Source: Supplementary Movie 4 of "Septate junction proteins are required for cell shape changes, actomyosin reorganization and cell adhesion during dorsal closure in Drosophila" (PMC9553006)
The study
The authors examine Drosophila embryos with strong loss-of-function mutations in three core septate junction genes (Mcr, cora, Nrx-IV) during dorsal closure, the mid-embryonic stage when the two lateral epidermal sheets are drawn over the amnioserosa, the extraembryonic tissue covering the dorsal gap. This stage comes before septate junctions mature.

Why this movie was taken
It is the Nrx-IV[4304] mutant example in a set of live recordings that also includes wild type, Mcr[1] and cora[4]. Single panel, greyscale, dorsal view of one living embryo, mounted around the end of germ band retraction or early dorsal closure. The signal is tdTomato-tagged E-cadherin, which marks cell outlines. Each frame is a projection of 8-20 planes 2.4 µm apart, spinning disc confocal, 20X objective, one frame every 10 min; 27 frames. No clock or scale bar is visible in the frames seen.

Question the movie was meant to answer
How do the dorsal opening, the tissues around it and the E-cadherin signal change over time in this mutant?

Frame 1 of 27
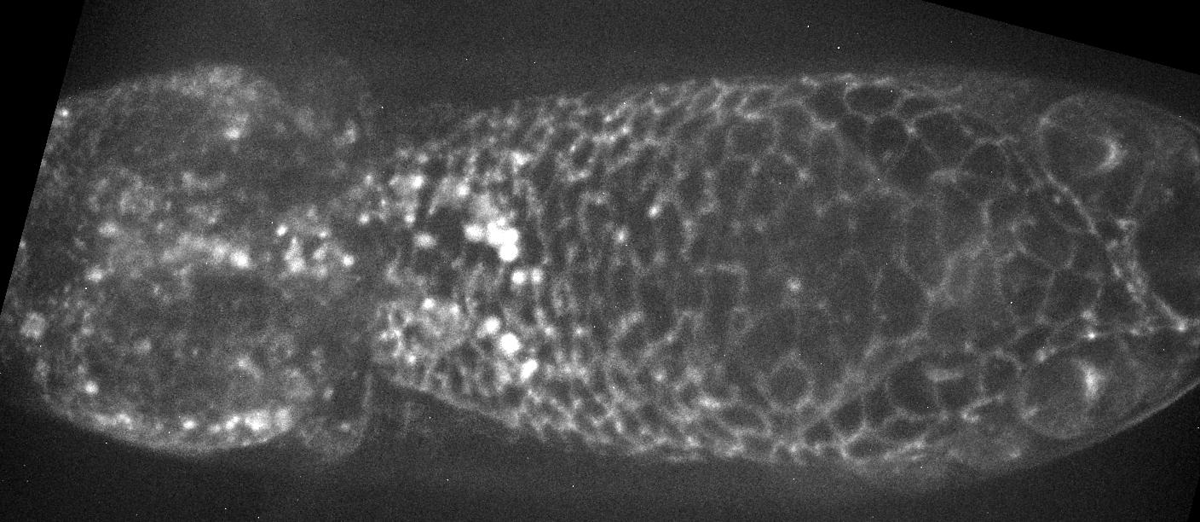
This embryo is about to close, or is just beginning to close, its back. In normal dorsal closure, the squamous amnioserosa cells pulse, constrict apically and are gradually internalised, while an actomyosin cable at the epidermal edge and zippering at the two ends bring the lateral sheets together. Adherens junctions, marked here by E-cadherin-tdTomato, transmit these forces from cell to cell. Nrx-IV is a transmembrane protein that binds Coracle in septate junctions. Those junctions have not yet matured as barriers, so this mutant asks whether the protein matters earlier, for adhesion, cell shape or tissue tension.

The dorsal side is still wide open: large polygonal cells, probably amnioserosa, span most of the exposed surface in a continuous network. They are broadest mid-sheet and become narrow and crowded toward the large paired lobes at one end, perhaps because that tissue is folded or compressed there. Smaller epidermal cells are probably wrapping around the flanks, but I cannot trace a complete leading edge or see any seam. Whether the lobes are head or a not fully retracted germ band is unclear from one frame.

Bright round bodies cluster where the sheet meets the lobes. They could be dying or extruded cells, engulfed debris or E-cadherin-rich vesicles, and cannot yet be attributed to the mutation.

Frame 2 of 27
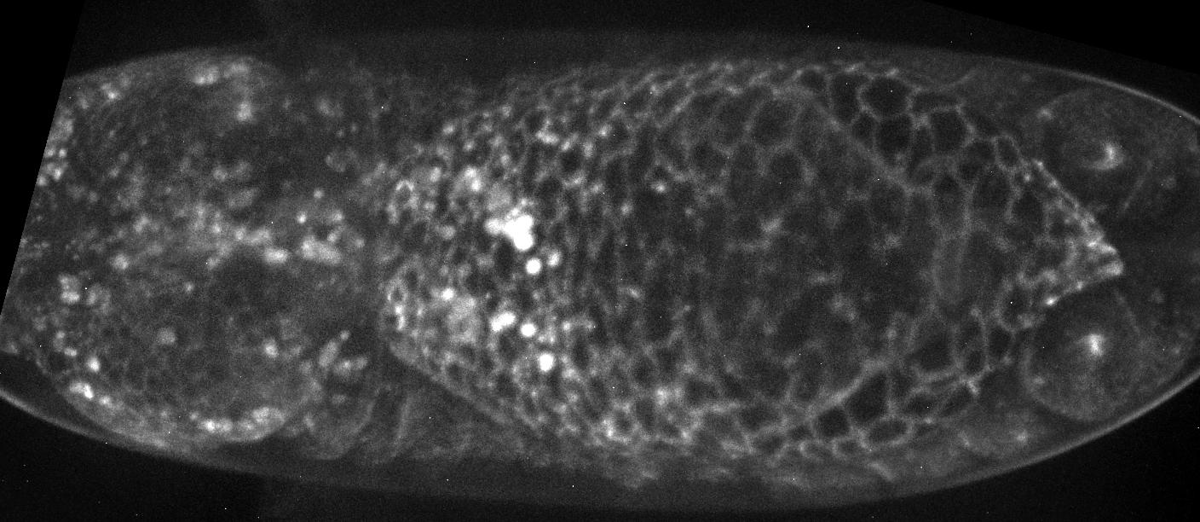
The dorsal surface stays wide open, but its tail end is changing shape. There the amnioserosa now tapers to a clear point, an early canthus, between two rounded structures with bright centres. These are probably posterior spiracles, whose invaginated lumens are rich in E-cadherin, which would make the paired lobes opposite them the head rather than unretracted germ band. The spiracles have moved closer together and the point of the sheet has drawn toward the head relative to them, as expected if the flanking epidermis is converging and the posterior canthus is forming. A slight roll of the embryo could account for part of this, and I see no seam yet.

The amnioserosa remains a continuous network of about the same width, so adhesion is holding without gross tearing and closure is not yet measurable. The bright round bodies keep much the same arrangement near the head, more like persistent material, perhaps engulfed debris, than rapidly turning-over junctional vesicles.

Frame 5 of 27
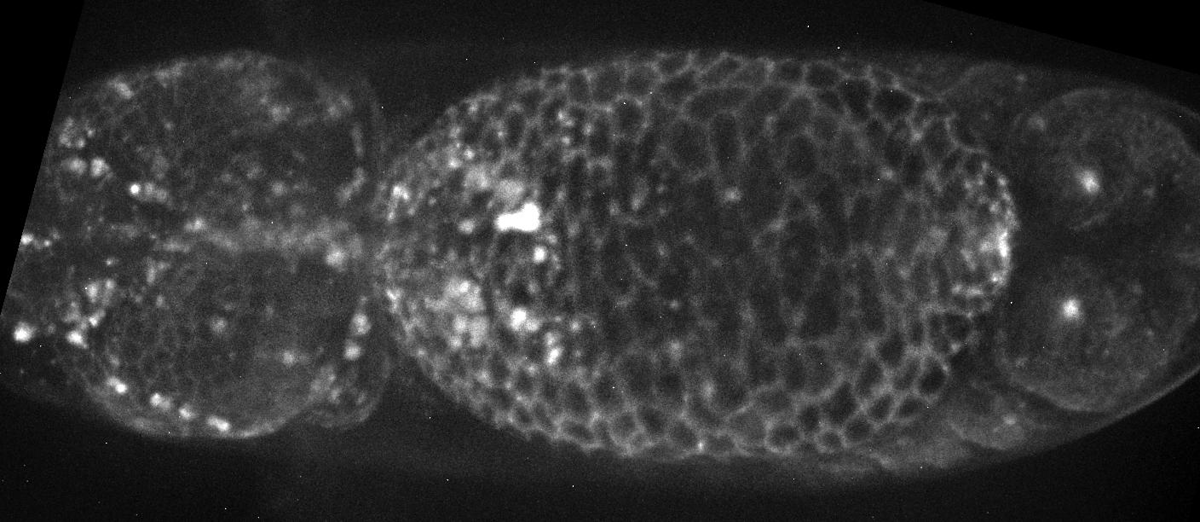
The posterior end of the opening is shortening ahead of any lateral narrowing. Over about 30 min the amnioserosa's tail-end margin moves headward, quickly at first and then more slowly, while its head end stays put and its greatest width hardly changes. The opening has lost roughly a seventh of its length. The two spiracles steadily converge behind it, so dorsal epidermis is probably coming together there, although its cells are too dim to show a seam.

The pointed tip has become a blunt arc, so calling it an early canthus was premature. Just inside this arc the amnioserosa cells are small and crowded with bright E-cadherin, as expected if apical constriction packs junctions together; overlap of curved membrane in the projection could add to this. The late settling of germ band retraction could also reshape this end.

Mid-sheet outlines are now clearer, probably because the sheet has shifted or flattened in depth. The network stays continuous, so adhesion still holds without Nrx-IV, and the bright bodies persist.

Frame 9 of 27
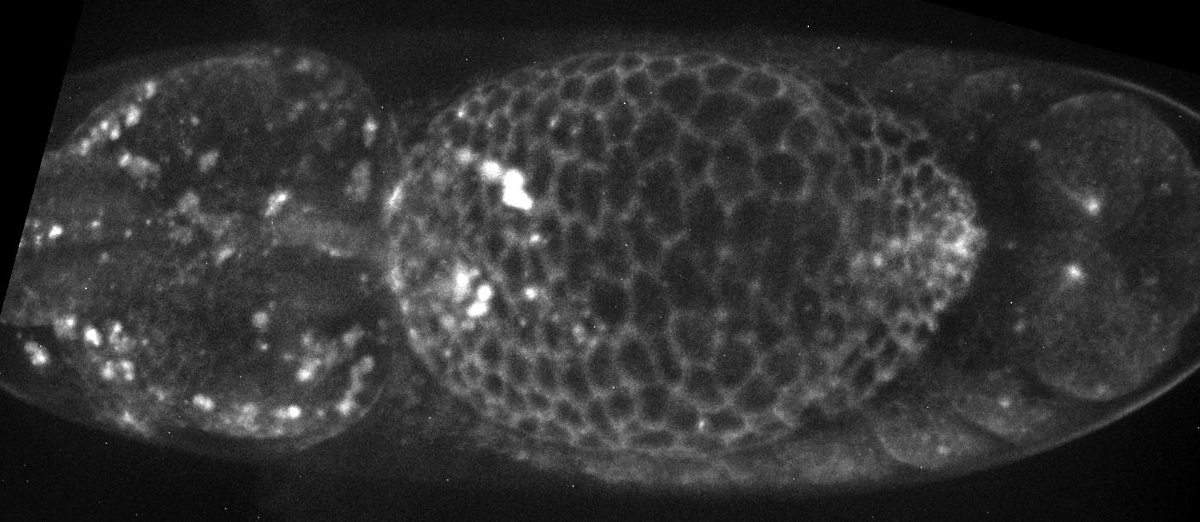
The posterior canthus is now taking shape: over about 40 min, the amnioserosa's blunt tail end narrows to a point and keeps retreating headward, slowly and steadily. The spiracle lumens converge to about half their former separation, so the flanking posterior epidermis is very probably being drawn together, although no seam or zippering is resolved. The opening loses only about 6% more of its length, and its greatest width barely changes.

The patch of small, E-cadherin-bright cells now extends farther in from the tip, consistent with constriction and junction packing spreading from this end, or with the sheet folding under. Mid-sheet cells remain broad and their outlines look smoother, so contraction is not uniform. The head end rounds up without clearly advancing. Nrx-IV loss has therefore not stopped posterior closure or broken adhesion.

Bright bodies in the amnioserosa persist but regroup into compact clusters. Those in the head rearrange between frames, so some are probably debris carried by macrophages.

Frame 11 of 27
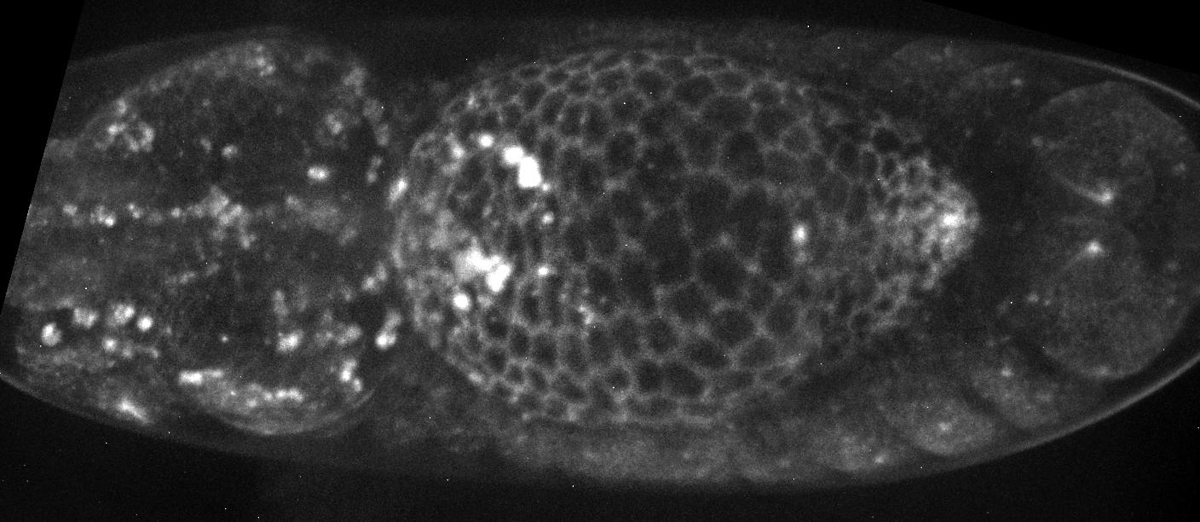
The tail-end canthus is sharpening faster than the opening shortens. Over 20 min the amnioserosa's tip narrows to a beak with slightly concave flanks and E-cadherin concentrated at its point, as expected if constricting cells are being packed between converging epidermal edges. The opening loses only about 2% of its length, but the spiracle lumens close by roughly another quarter and the epidermis between them and the tip lengthens. That fits epidermis being drawn together behind the canthus, possibly by zippering, though no seam is resolved.

The greatest width falls by about 5%, nearly all from one flank. Segment grooves on that side also come into view, so a slight roll could explain much of it. Head-end cells stay small and crowded without clear retreat, and the sheet remains intact.

A bright body near the tail end moves headward and becomes compact, probably an extruded cell or debris-laden macrophage. Part of the patch I attributed to spreading constriction was therefore probably this body. Macrophage-like clusters in the head keep rearranging.

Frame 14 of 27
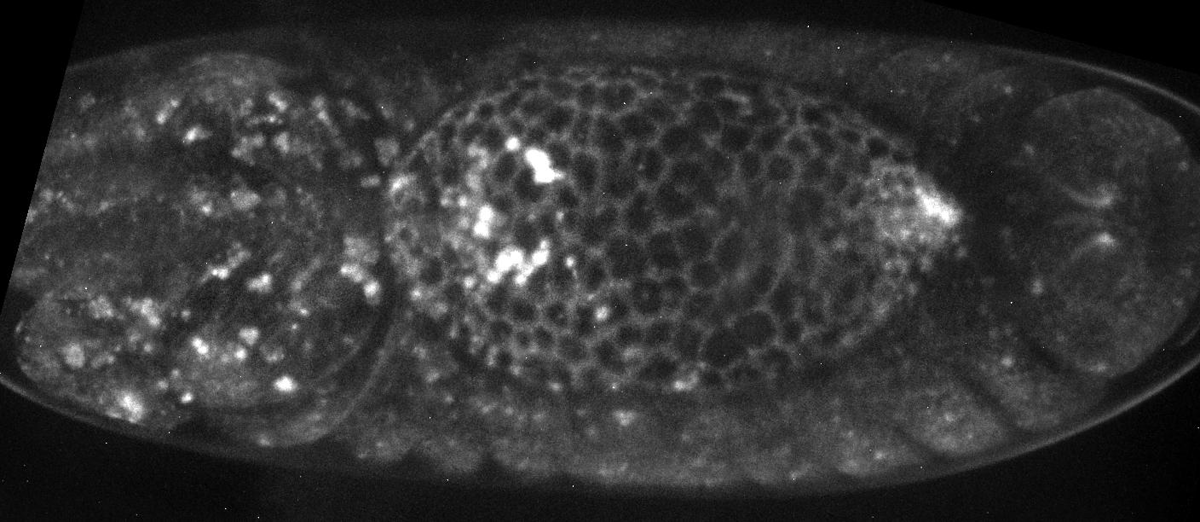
The amnioserosa now narrows from side to side, the first substantial lateral closure here. Over 30 min its greatest width falls by about 14%, mostly after the first 10 min, while its length hardly changes. Both flanks move inward, one more than the other. The spiracle midpoint barely shifts as the lumens converge further, so a roll may explain the asymmetry but probably not the whole loss.

Many mid-sheet cells look smaller, consistent with apical constriction drawing in the epidermis, although faint streaks suggest the sheet is also wrinkling or deeper tissue is showing through. The blunt head end tapers, making the opening eye-shaped with a probable anterior canthus, and a groove sharpens between head and trunk. E-cadherin brightens at the tail canthus, probably as junctions pack together and cells fold inward; no seam is resolved.

The small bright body near the tail disappears, having perhaps left the imaged depth, while the head clusters keep rearranging. The network stays intact, so Nrx-IV loss has not prevented coordinated closure so far.

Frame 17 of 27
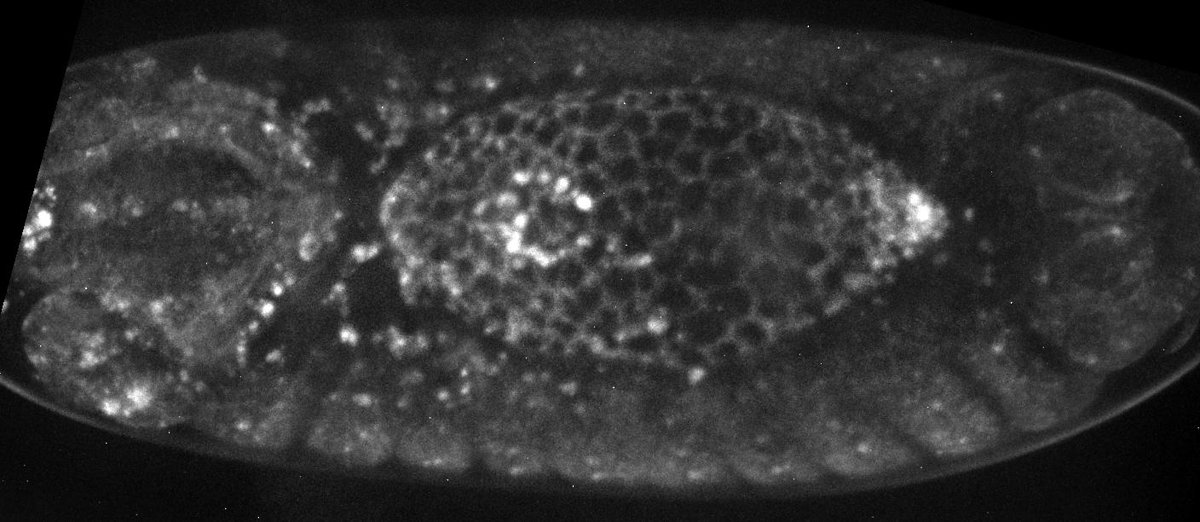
The head is separating from the dorsal surface, probably as the amnioserosa's attachment to the anterior epidermis fails while closure forces act on it. Over 30 min the boundary groove first blurs, then becomes a dark gap that widens around both anterior flanks. The tissue fold linking head to trunk disappears, and the head margin recoils while the amnioserosa's rounded front stays almost in place, E-cadherin bright along its rim. The groove and probable anterior canthus in the last note were therefore probably early signs of this separation. Deep infolding could also look dark, but the widening gap and ragged flank favour a tear.

The amnioserosa keeps narrowing, by about 12%, with little change in length. Its network remains continuous, so cell–cell adhesion holds within the sheet while its border appears weaker. Nrx-IV loss may weaken that interface, though this embryo alone cannot show it.

Bright bodies, some joined by thin strands, now lie in and beside the gap, perhaps exposed macrophages or tissue remnants. Those over the amnioserosa fragment into a ring of smaller bodies.

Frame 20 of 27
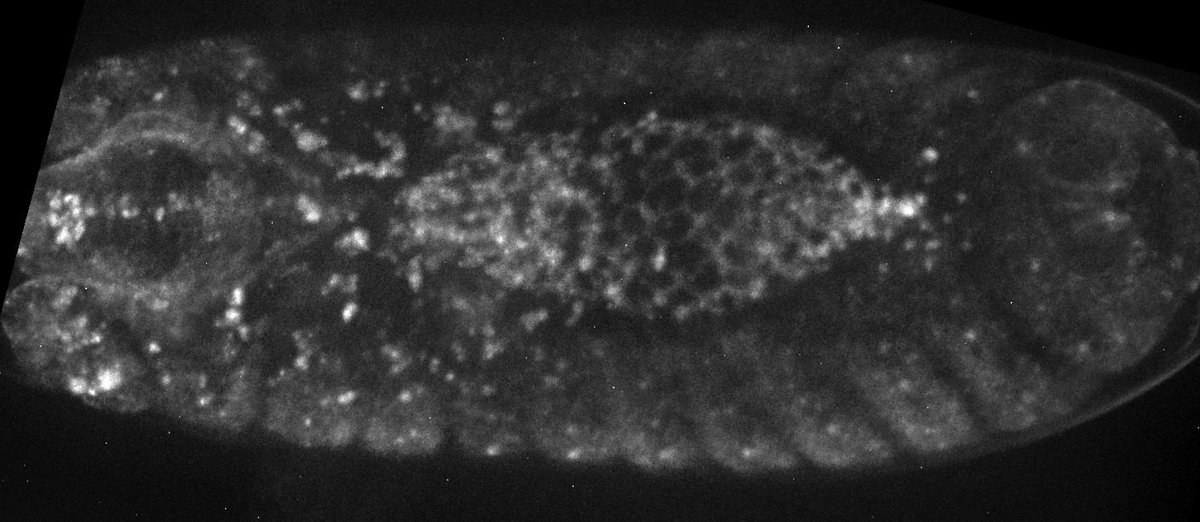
The amnioserosa keeps narrowing, and the lateral epidermis still follows it although the anterior border is open. Over 30 min its greatest width falls by about a quarter, in every 10-min step and from both sides, while its length falls by about 8%, mostly at the end. Landmarks on the two flanks converge by about half as much as the sheet narrows, much as over the previous 30 min, so its side edges probably still transmit pull. The wild-type recording narrows at about the same pace from a similar shape, so the rate itself looks normal. By the end, dark margins broaden along both sides, perhaps an early loosening there, though a fold would look similar.

Contraction is strongly uneven. The head-end third collapses into a narrow mass where individual outlines blur, as expected if constricted cells crowd, fold or sink once anterior anchorage is lost. Mid-sheet cells still form a clear network, so E-cadherin adhesion persists there. The tail canthus draws out into a thin, beaded stalk; wild type forms one too, so this probably reflects normal gathering and internalisation of amnioserosa behind the canthus.

The ring of bright bodies disperses, while similar bodies keep rearranging around the gap and flanks, as mobile, debris-laden macrophages might.

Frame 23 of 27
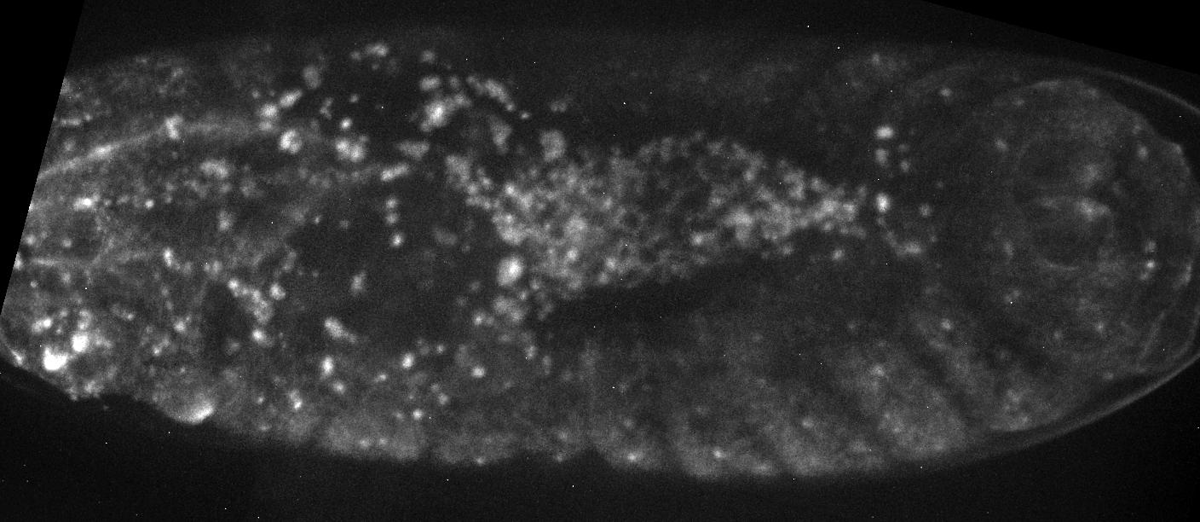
The amnioserosa now uncouples from the epidermis and collapses on itself rather than closing the back. Over 30 min its greatest width falls by about a third, yet the flanks, which had been converging, almost stop moving toward the midline. A dark cleft opens along one flank and the spiracles cease converging and begin to separate slightly. The lateral attachment is therefore probably failing too. The sheet also loses nearly 30% of its length, mostly in the last 20 min. Most of this is its free head end pulling back; the tail end moves less, and about half of that is a headward shift shared with the whole trunk. In the wild-type recording the sheet narrows just as fast at this stage but stays long and anchored at both ends, so lengthwise collapse is the abnormal feature.

The thin tail stalk breaks into bodies or pulls in. Wild type has scattered bodies beside its canthus as well, so this alone does not show that the tail anchorage has failed.

Mid-sheet polygons give way to crowded puncta. E-cadherin may be clustering or being internalised as cells constrict and round up, although folding would also blur outlines.

The anterior gap widens into a large hole, and the head abruptly loses its symmetrical arrangement, probably buckling or twisting once untethered. Macrophage-like clusters keep rearranging around it. General deterioration of this embryo could contribute.

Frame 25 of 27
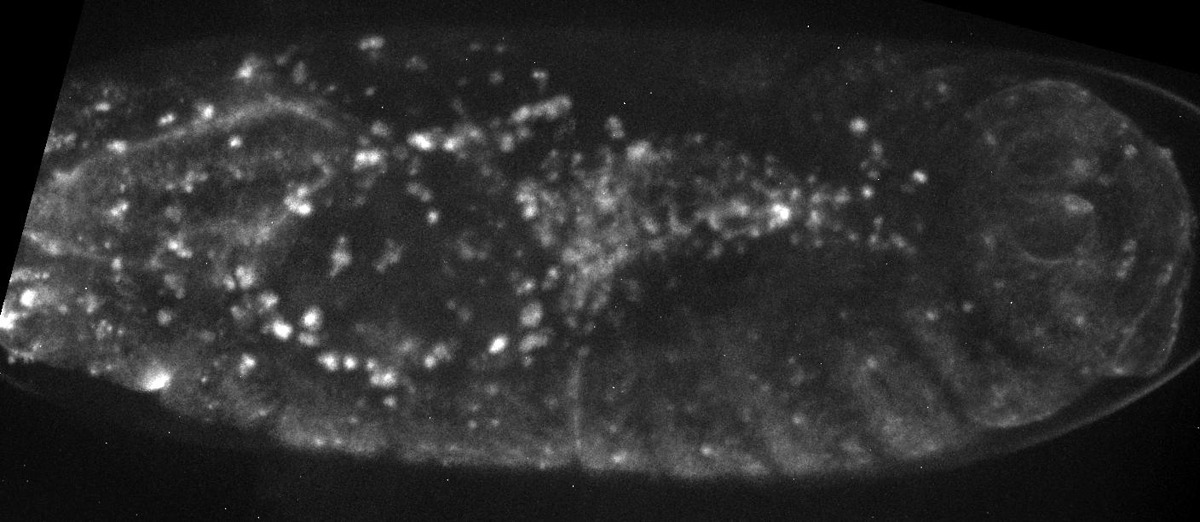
The amnioserosa is now losing its sheet structure, and the closure attempt has effectively ended. Over 20 min its compact mass thins into a ragged cluster at the head end, with a sparse tail arm of scattered puncta. Continuous cell outlines are no longer traceable, so adhesion within the sheet, which held until recently, is probably failing as cells round up, die or internalise E-cadherin. Sinking out of the imaged depth could also contribute. The flank epidermis beside the cleft does not follow: it makes no progress toward the midline, the cleft beside the remnant broadens and the spiracles separate a little more. A fine transverse line sharpens across that flank, level with the remnant's front, probably a furrow or fold forming where the torn front part of the trunk meets the rest.

The anterior hole becomes rounder, perhaps because yolk or gut bulges into it, while the untethered head shifts farther forward than the trunk. Bright bodies gather within 10 min into an arc around the hole and largely stay there. Embryonic macrophages are known to migrate to damaged tissue [PMC4194352], so recruitment is plausible, but passive displacement by bulging tissue would look similar. This late breakdown may be secondary to the tear rather than a direct effect of Nrx-IV loss.

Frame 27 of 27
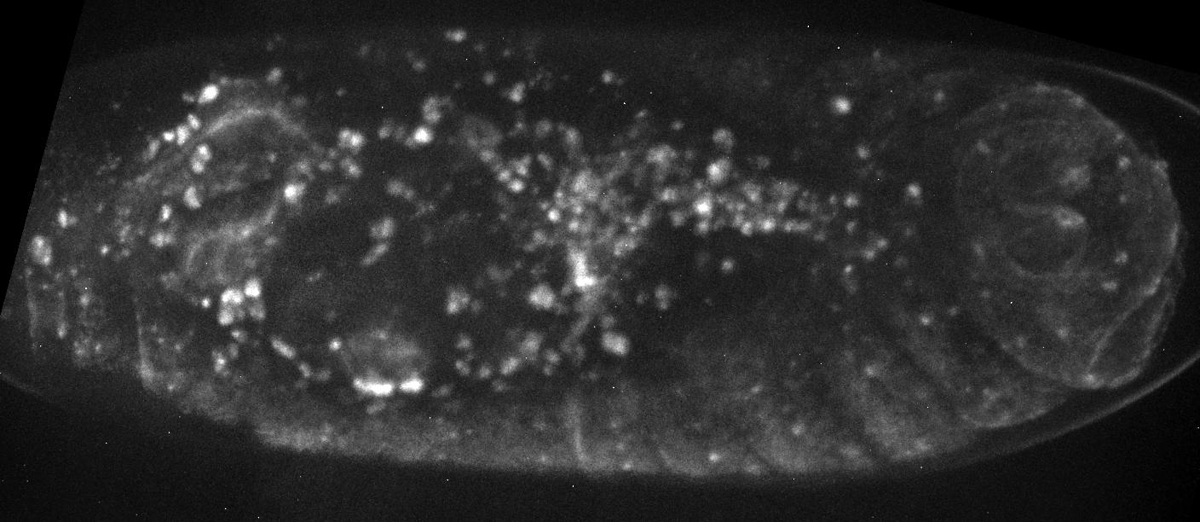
The embryo ends with its back open: the amnioserosa is breaking into separate round bodies, and the epidermis is not closing over it. Over 20 min the compact mass coarsens into larger discrete bodies and its tail arm shortens, with most of its fine E-cadherin texture lost. Probably the cells are rounding up and dying, or macrophages are engulfing the remains; either would mean that adhesion within the sheet has failed. The flank epidermis stays organised, with its segment grooves and a sharp transverse furrow that now meets the remnant's front. It makes no net progress toward the midline, and the spiracles separate a little further, as expected if the pull across the back has gone and the tissue is relaxing.

The head keeps folding. Its internal ridge becomes more arched and a curled fold sharpens beside the hole, while regular transverse furrows appear in front and to one side, perhaps epidermis rolling into view. Bright bodies regroup along the ridge and the hole's rim, where a small mound now bulges, possibly gut or yolk. The hole does not shrink, so no effective repair is visible.

Overall, closure began and sheet adhesion initially held; the anterior border gave way first. This one embryo cannot separate Nrx-IV loss from general deterioration.

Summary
In normal dorsal closure, contracting amnioserosa and a tensioned epidermal edge pull the lateral sheets over the back, with E-cadherin junctions carrying force between cells. In this Nrx-IV mutant, closure starts. From 0 to 100 min the amnioserosa's tail end retreats headward and sharpens into a canthus, E-cadherin concentrates there, and the spiracles converge. From 100 to 130 min the opening also narrows, by about 14%, as mid-sheet cells shrink. By 160 min a dark gap separates the head from the amnioserosa's anterior border, probably a tear, while the amnioserosa network remains continuous. From 160 to 190 min the sheet narrows by another quarter, at about the wild-type pace, and the flanks still converge with it. From 190 to 220 min the flanks almost stop while the sheet goes on narrowing and loses nearly 30% of its length, mostly as its free head end pulls back, so it is probably detaching. Cell outlines give way to puncta, and by 260 min only scattered round bodies and a ragged cluster remain. The back stays open, the spiracles drift slightly apart and the head folds abnormally, while the flank epidermis keeps its segment grooves.

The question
The movie answers this largely at the level of tissue. The opening shortens from the tail (frames 1–11) and narrows (frames 11–20) but never closes. The head separates by frame 17, the epidermis stops following after frame 20, and the amnioserosa collapses lengthwise (frames 20–23) and fragments (frames 25–27). E-cadherin first outlines a continuous network, brightens at the tail canthus (frames 9–14), then becomes punctate as outlines disappear (frames 23–27). In the wild-type recording, an opening of the same shape as at frame 17 becomes a thin slit within 100 min and is nearly gone by 140 min, without an anterior gap and with a continuous E-cadherin band to the end. Less clear here are where the epidermal edge lies, whether any seam forms, and whether E-cadherin is lost, internalised or out of the imaged depth. One embryo per genotype cannot show that Nrx-IV loss caused the failure, but closure and head involution defects are documented for this allele and other septate junction mutants [PMC4978892].

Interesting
First, the anterior border fails while the amnioserosa sheet still holds (frames 14–17) and before the lateral epidermis stops following (after frame 20). The cora[4] recording also opens dark holes between head and amnioserosa; wild type does not. The border with the head may be the weak link, through poor adhesion or because uncoordinated head involution overloads it. I am fairly confident of the order, much less of the cause. Laser cuts at the border and within the sheet, with integrin and myosin markers, in mutants and Nrx-IV-rescued siblings, would test this.

Second, what goes wrong in the amnioserosa is probably anchorage rather than contraction speed. It narrows about as fast as wild type (frames 17–23), but wild type stays long while this sheet shortens from its free end. The bright tail canthus and beaded stalk occur in wild type too, so they are probably normal. Confidence is moderate, from one embryo each. Finer optical sections with cell tracking would test it.

Third, bright bodies are present in the amnioserosa before any tear (frame 1) and later gather around the anterior hole (frames 24–27). Similar scattered bodies appear in wild type, so many are probably ordinary macrophages, and only the gathering looks related to damage. Confidence is low; passive displacement is possible. Macrophage and caspase reporters would identify them.

